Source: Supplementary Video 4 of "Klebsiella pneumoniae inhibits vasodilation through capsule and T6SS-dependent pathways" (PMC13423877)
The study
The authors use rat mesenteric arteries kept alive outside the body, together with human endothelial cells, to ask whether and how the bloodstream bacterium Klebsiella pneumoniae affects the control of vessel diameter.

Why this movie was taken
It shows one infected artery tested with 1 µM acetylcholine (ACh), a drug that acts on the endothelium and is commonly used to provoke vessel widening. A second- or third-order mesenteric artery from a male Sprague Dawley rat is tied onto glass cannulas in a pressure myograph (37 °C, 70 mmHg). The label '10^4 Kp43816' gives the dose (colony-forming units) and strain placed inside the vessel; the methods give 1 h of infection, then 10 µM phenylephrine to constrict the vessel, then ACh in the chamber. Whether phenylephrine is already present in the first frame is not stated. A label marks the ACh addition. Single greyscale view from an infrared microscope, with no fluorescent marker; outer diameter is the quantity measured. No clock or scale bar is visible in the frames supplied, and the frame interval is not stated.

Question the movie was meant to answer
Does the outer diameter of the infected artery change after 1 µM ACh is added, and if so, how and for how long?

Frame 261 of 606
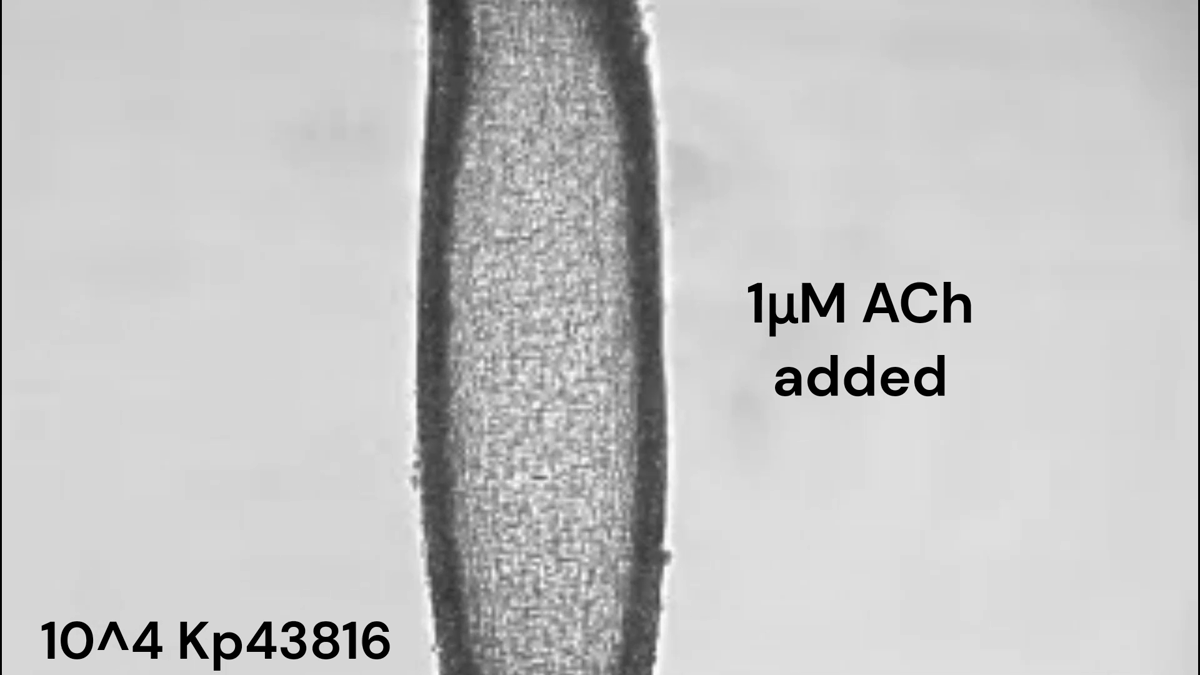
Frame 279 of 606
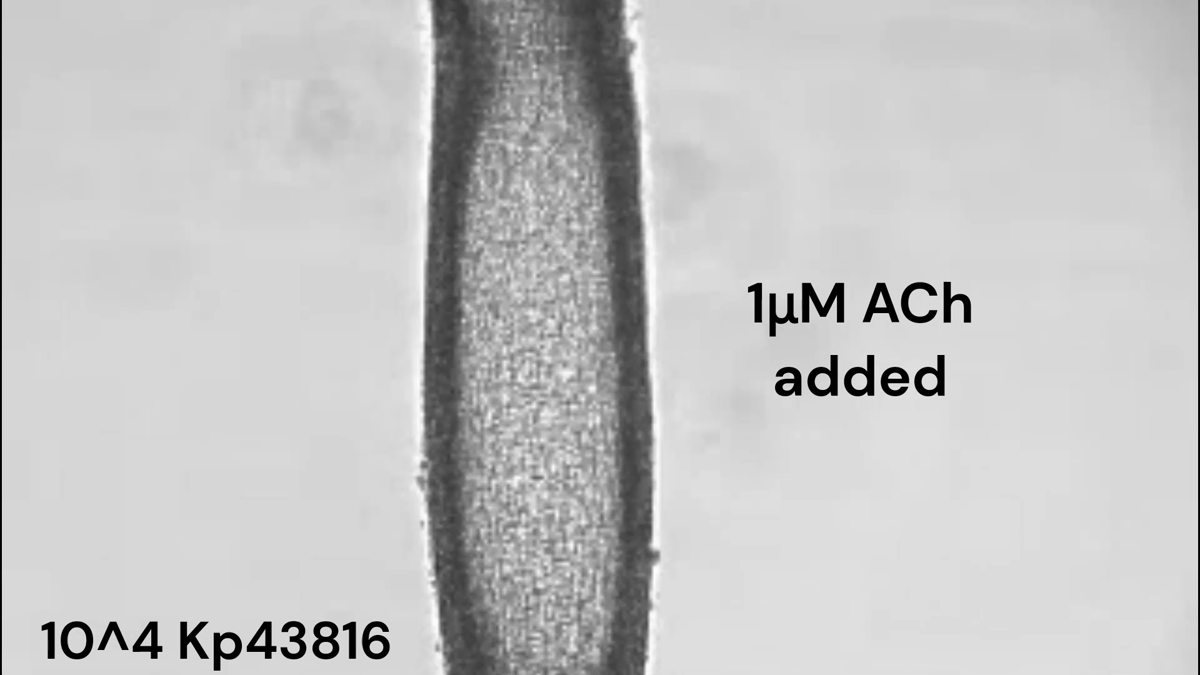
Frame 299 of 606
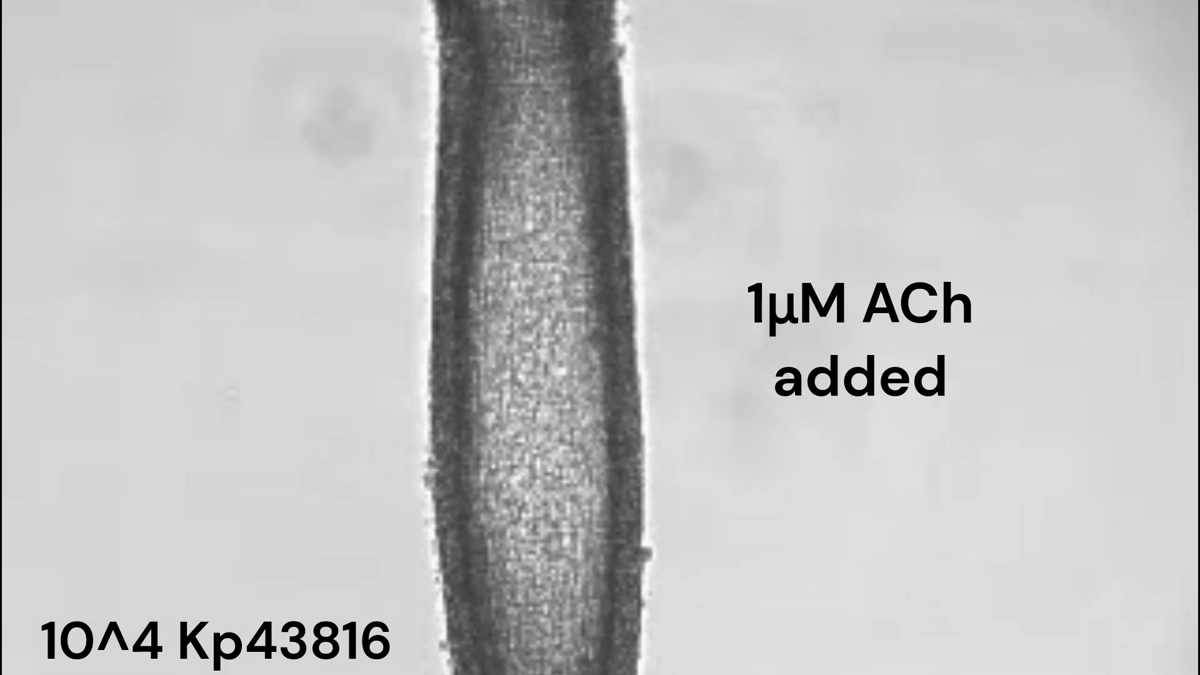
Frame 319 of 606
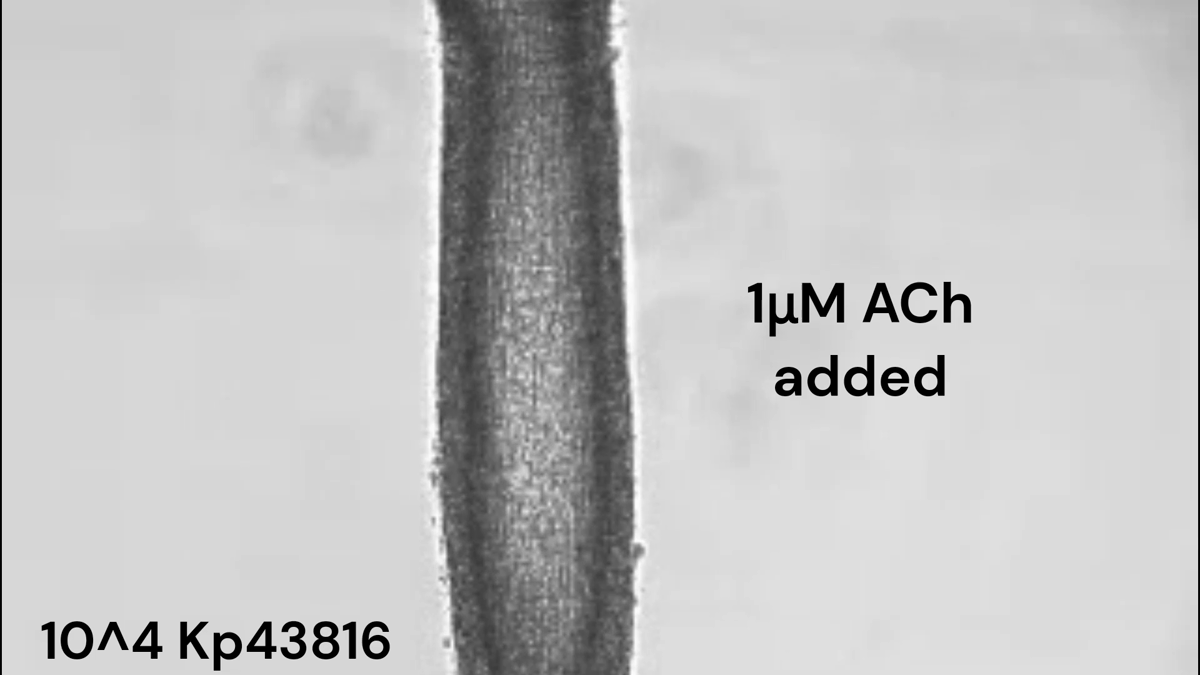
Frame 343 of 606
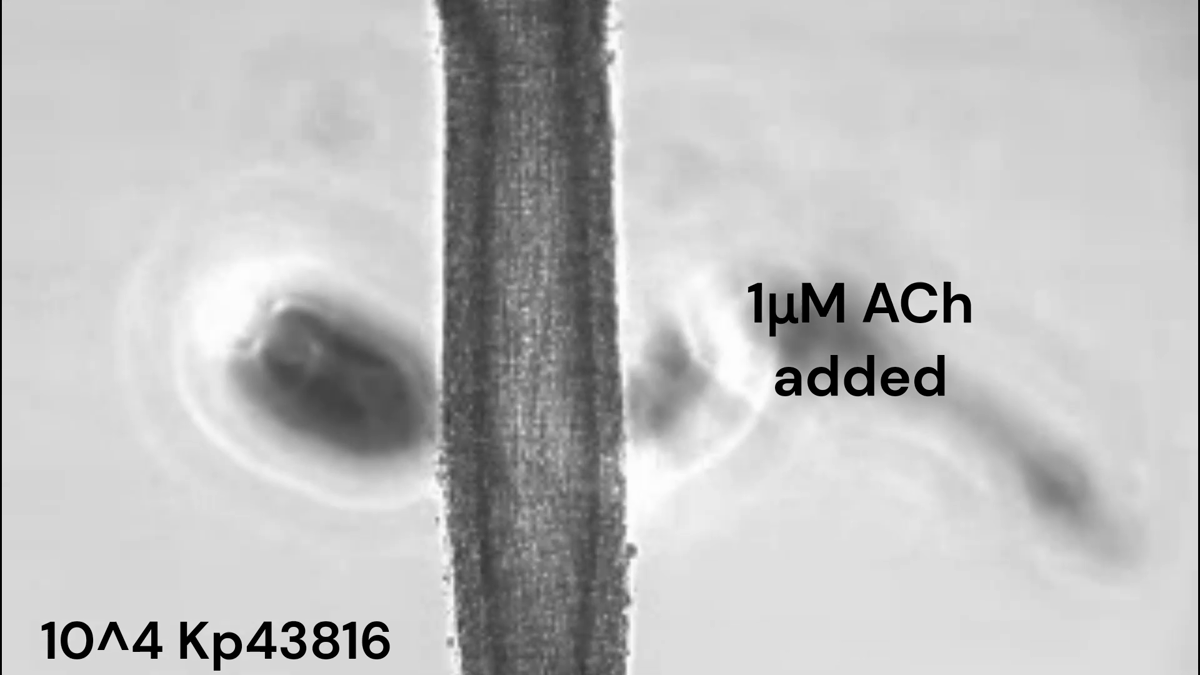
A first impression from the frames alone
Retightening starts in the same interval in which a new out-of-focus ring settles in the bath view. Seen: a faint smudge beside the upper vessel becomes a clearer ringed patch between the sheets for frames 261 and 277, and stays to the end. In that interval the artery leaves its plateau, and my notes record sharp inward jumps near frame 273. Established: mesenteric smooth muscle constricts again if ACh is washed out or diluted, or if fresh phenylephrine is added. Inference: an unlabelled bath exchange, addition or flow change may have triggered or hastened the return of tone, or debris may simply have landed by chance. The notes did not consider this, and it directly affects whether the short dilation can be read as endothelial failure.

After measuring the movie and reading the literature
New bath speck did not start the retightening
In this one infected artery a speck settles in the view while the vessel retightens, but tightening had already begun along the measured length before the speck arrived, so the speck did not start it, although a brief disturbance at the same moment might have speeded it.

Three limits come first. There is no pressure, temperature or event log; only one infected vessel that dilates was filmed; and nobody disturbed the bath on purpose. What can be tested is order and precedent, not cause.

The first reader saw an infected artery begin to retighten as a ringed speck appeared beside it. The speck is real. A faint smudge was there from the start; a darker body arrives at frame 273, is ringed by 277, and stays. In frame 271 alone the fixed background spots also flicker and the upper-right corner brightens, the largest such excursion in the movie. Comparable flickers accompany labelled ACh additions here and in Video 1, so someone may have touched the rig, although the pattern at 271 does not match the addition.

The order argues against a trigger. Across eight rows and three edge thresholds, the fall began at 255-261 in 24 of 24 fits, and every row had lost 4-9 px by 269. What coincides with the flicker is a change of character: from 271 the smooth decline becomes steps and rebounds. That coincidence is the main evidence against dismissing the event, and I leave about one chance in five that a disturbance hastened the fall.

Precedent weakens that reading. Uninfected Video 1 fades slowly and then drops into a similar sawtooth at about frames 195-197. A detector that finds its ACh handling finds nothing above threshold in 186-205, though one region had a flicker at 178. This is 1 of 1 control, at another ACh dose, and its steps begin about 46% of the way down rather than 8%. Three of three later bath events in the main movie left the diameter within 1 px of extrapolation, two of them after the vessel had settled. Phenylephrine oscillation in these arteries is established.

The paper already plots the retightening. Both of the untreated wild-type infected traces at 1 µM ACh that I found retighten, Fig. 1d and, partly, Extended Data Fig. 1g; Fig. 1d marks no addition during the fall. Methods describe no washout between doses. Other vessels, including uninfected ones under L-NAME, retighten too, whereas the untreated uninfected vessel at 1 µM stays dilated.

I conclude that the ring did not start the retightening and is most likely debris or a droplet. Why the dilation fades, and what caused the flicker, are untested here. Nothing in this finding bears on endothelial failure either way.

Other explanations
(a) Disturbance or flow change hastened an ongoing fall or set off oscillation: about 20%. FOR: exact coincidence at 271; 4-8 px below extrapolation; largest vignette outlier of the movie. AGAINST: Video 1 makes the transition without a detected one (1 of 1); deviations as large from a short linear extrapolation occur where the curve bends, e.g. -8.4 px after 197, which is only a keyframe, so the deviation itself is not distinctive. Not excluded.
(b) Unlabelled exchange, washout or addition caused the retightening: about 5%. FOR: fixed-spot and vignette flickers also accompany labelled ACh additions (main 119-123; Video 1 57-62). AGAINST: fall starts first in 24 of 24 fits; pattern at 271 does not correlate with 119-131 (r 0.06-0.11, a check, weakened by the printed label); Methods describe no washout between ACh additions; Fig. 1d marks none during the fall. A very early addition leaving no optical trace before 271 is not excluded.
(c) Wall movement dislodged debris (reverse cause): about 10%, compatible with the ring being harmless. FOR: jerks start at 271, ring at 273. AGAINST: does not explain the brightening far off at upper right.
(d) Codec or keyframe artefact: about 3%; keyframes recur every 16 frames (261, 277, 293) but the ring evolves at 273-275.
(e) Refocus or stage shift: about 5%; the vessel stays sharp and the change is local to the left patch in difference images, but registration across the event was unusable.

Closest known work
Nearest: source PMC13423877 (opened), which already plots the transient infected response (Fig. 1d); what is left as new is only the timing of an incidental optical event in one movie, which is not a biological finding. PMC7418934 (opened, passages): rat mesenteric arteries oscillate under micromolar phenylephrine, circa 0.05-0.2 Hz; same kind of oscillation, no infection and no ACh fade. It reports that blocking NO synthesis abolishes ordinary vasomotion, so the sawtooth does not straightforwardly report loss of NO. PMC4221422 (opened, passages): ACh/EDHF responses in pressurised rat mesenteric arteries under L-NAME; passages gave no time course to compare. PMC5949301, PMC6221078: search results only. No paper on bath debris confounding myography appeared in my one search aimed at it.

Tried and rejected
Event-triggered test: automatic event list was dominated by keyframes every 16 frames, and the group 261-283 was started by a keyframe, so its -4.6 px is not evidence; similar or larger deviations occur at bends elsewhere (-8.4 at 197, +4.0 at 149). The group 85-135 is dominated by the label fading in. Diameter edges fail where debris or label touches the vessel (spike at 337-347), so clear rows were used. Template and high-pass correlation are contaminated by the vessel's halo; ring timing rests on difference images. Right-spot registration across the event gave an implausible shift for the same reason (r 0.72, 4.4 px) and is not used. Pattern correlation of 271 with ACh handling gave no match. In Video 3 a 3-4 px dip at 137-143 coincides with debris traffic: unexplained, and a reason not to call all disturbance harmless. One script stopped on an error, rerun in a check.

